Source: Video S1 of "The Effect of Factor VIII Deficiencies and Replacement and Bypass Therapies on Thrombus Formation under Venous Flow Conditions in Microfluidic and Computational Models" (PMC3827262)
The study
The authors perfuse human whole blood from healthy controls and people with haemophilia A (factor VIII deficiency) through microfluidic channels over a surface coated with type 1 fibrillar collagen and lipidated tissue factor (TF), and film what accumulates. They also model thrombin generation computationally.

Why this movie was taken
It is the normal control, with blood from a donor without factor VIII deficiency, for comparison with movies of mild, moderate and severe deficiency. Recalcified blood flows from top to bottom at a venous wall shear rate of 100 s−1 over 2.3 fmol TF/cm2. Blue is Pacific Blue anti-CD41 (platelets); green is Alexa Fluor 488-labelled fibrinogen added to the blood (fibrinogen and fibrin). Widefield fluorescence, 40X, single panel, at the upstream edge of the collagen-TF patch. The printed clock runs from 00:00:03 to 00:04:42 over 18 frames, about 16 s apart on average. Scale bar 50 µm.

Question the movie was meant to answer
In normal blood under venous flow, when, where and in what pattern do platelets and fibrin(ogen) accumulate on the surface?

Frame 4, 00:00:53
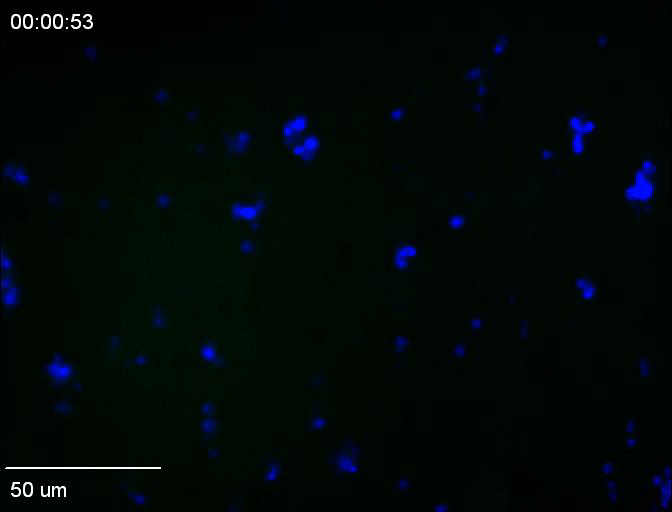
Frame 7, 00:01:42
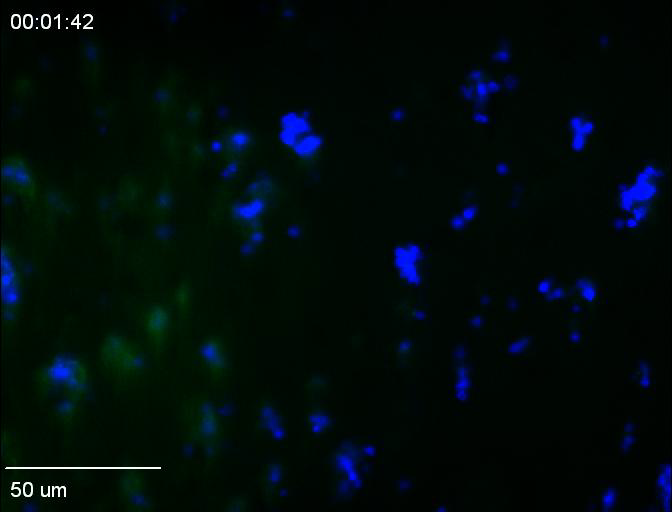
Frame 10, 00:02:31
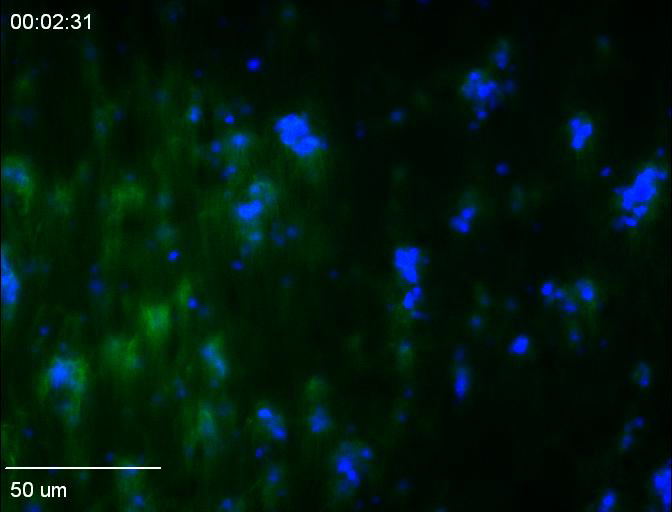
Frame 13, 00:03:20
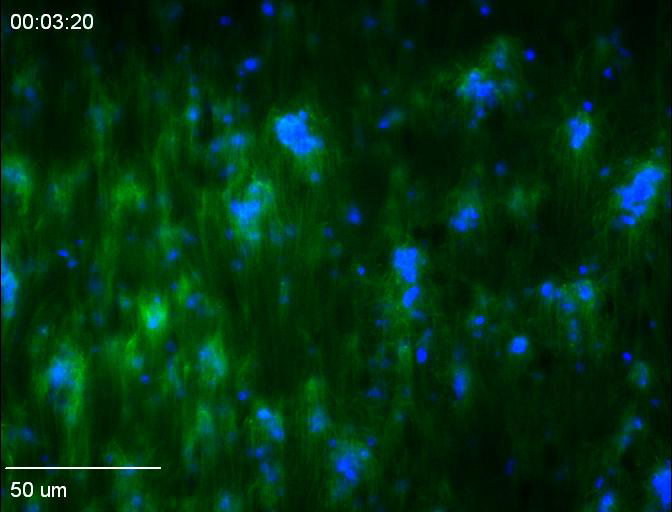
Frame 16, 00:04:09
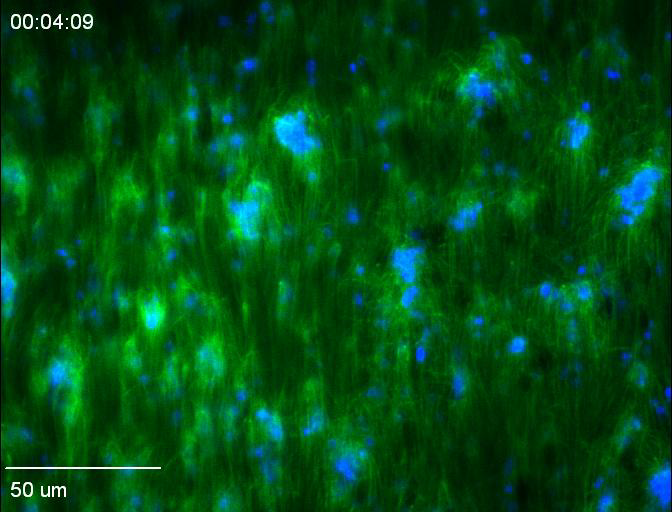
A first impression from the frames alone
Fibrin onset spreads across the flow rather than along it. Flow runs top to bottom, but fibrin(ogen) enrichment begins in the left third (frames 5-7), reaches the left-central aggregates (frames 8-10), and reaches the central and right deposits only by about frames 10-13. Known transport physics makes a gradient along the flow easier to expect, because thrombin and fibrin monomer are carried downstream faster than they diffuse sideways. A cross-stream order therefore needs another cause: an uneven TF or collagen coating, slower flow near a side wall, a gradual sideways spread of activation through the near-wall layer, or later ignition of the right half on its own. Left deposits look blurrier than right ones from early on, so a tilted focal plane may contribute. Blur alone should not create a lead in enrichment. The notes record the left lead but not that it runs across the flow.

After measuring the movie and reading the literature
Clot fibrin appears on one side first
In one film of normal blood flowing top to bottom over a clot-triggering surface, fibrin began on the left about 43 seconds before the right and came later towards mid-field, while the right half then lit up with little further delay.

What is missing comes first. The cause cannot be tested here: TF, side walls and patch edge are unseen, there is no second normal-control movie, and the one comparable movie (S2, mild haemophilia) does not repeat the lead (0 of 1). Everything below concerns one field of one movie.

In that field, fibrin(ogen) starts earlier on the left although blood runs top to bottom. The left third precedes the right in 10 of 10 row strips under three scores, by a median 42-44 s. All 12 left-half columns precede all 12 right-half ones, the closest pair by only 2-8 s. Among 46 platelet aggregates onset is later to the right, even with age and area held (partial rho 0.47-0.70). One score (+20, flat-field, uncontrolled) is weak: rho 0.28, p=0.06.

The full sweep claimed is not supported. Onset gets later over roughly the left 112-143 µm and then levels off. Right-half columns show no further delay or a slight reversal, although the lower strip continues to get later. The evenness of the ramp depends partly on flat-fielding. There is no order along the flow in the left third; the middle third starts later at the top.

Instrument explanations are weak: starting haze matches at both edges, drift is negligible, and added blur leaves the order. Left blur appears in S1, S2 and S3, so it looks like the rig, and S2 has it without a lead.

Platelets matter but do not suffice. Older and larger aggregates start sooner, yet of 13 early-born ones the 7 on the left reach 10% of their final signal at median 91 s and the 6 on the right at 123 s.

My best guess, about 60%, is a fixed sideways difference: uneven active TF or an oblique patch edge, or a nearby wall. Shear alone recovers too fast. Chance nucleation in one field remains possible. A sideways front is about 12-15%: a rough diffusion estimate permits the rate (inference), but early scattered spots and the uneven raw ramp speak against it.

The paper says fibrin spread over the field and plots whole-field values; end-point figures are uneven, sometimes brighter on the right. The nearest opened paper is the source itself, then TF-dose work. What remains new is one measured cross-flow order, probably an ordinary position effect. Its use is practical: a whole-image lag can hide local differences of about 40 s.

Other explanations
1. Sideways activation front overtaken by self-ignition of the right (about 15%). For: predicts ramp then plateau; rough Fisher estimate about 2.5 µm/s from D in Text S1 and 22 s doubling, near the observed 2 (inference, ignores washout). Against: spots across about 10-200 px are already green by 69 s; raw onset is not an even ramp; S2 shows none; 16 s frames cannot separate it from a preset gradient.
2. Side wall near the left edge (18%, inside the best guess). For: corner fibres reported for plasma. Against: computed shear is 83% of mid-channel at 50 µm from the wall and 97% at 100 µm, too narrow alone; no wall shadow seen; wall position unknown.
3. Chance unevenness of early nucleation sites, with nothing lateral behind it (about 15%). For: n=1 field, S2 unordered, within-side residual onset sd 17-19 s. Against: 10 of 10 strips, though neighbouring strips share streamlines.
4. Focus tilt or uneven illumination (about 5%). For: sharpness rises left to right in S1, S2 and S3, and haze peaks left of centre in S1 and S2; Fig. 1A control is also brighter on the left. Against: S2 has both and no lead; own-final scores keep it.
5. More or earlier platelets on the left (about 5%). For: older and larger aggregates do start sooner (rho 0.53, -0.42) and spot counts are a little higher on the left (32 vs 20, 26). Against: blue coverage is lower on the left (2.6% vs 5.2, 5.8%, blur-affected) and partial rho 0.47-0.70 remains.

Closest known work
Nearest: PMC3827262 (source; opened): same movie, spread over the field described; cross-flow timing not.
PMC7368055 (opened, passages): TF dose shortens time to first fibrin on microspots under flow; differs: one time per spot.
PMC5501595 (opened, passages): clotting front from immobilised TF; differs: still plasma, no flow.
PMC2823678 (opened, passages): model, flow threshold, clot starts downstream and moves upstream; differs: no lateral axis.
PMC3552855 (opened, passages): same collagen assay, notes fibrillar collagen heterogeneity; differs: platelets only.
PMC10787300 (opened; word search found no match). PMC5874059 (not opened; search abstract only): Dictyostelium waves cross flow; analogy.
Left as new: only the measured cross-flow onset order in this one field. Not found in searches 18, 19, 21-25, 31, 32, which cover the open PMC subset.

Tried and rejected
Vignetting, drift, saturation and blur as sources of the lead. Straight-line sweep and single step (worse in 3 of 3 column scores, a check, and; the step comes closest on raw data, 1662 vs 1137). Platelet age and size as sole cause. Low wall shear as sole cause. Thicker left coating inferred from blur (same blur in S2, S3). A check failed on a syntax error and was rerun as a check.

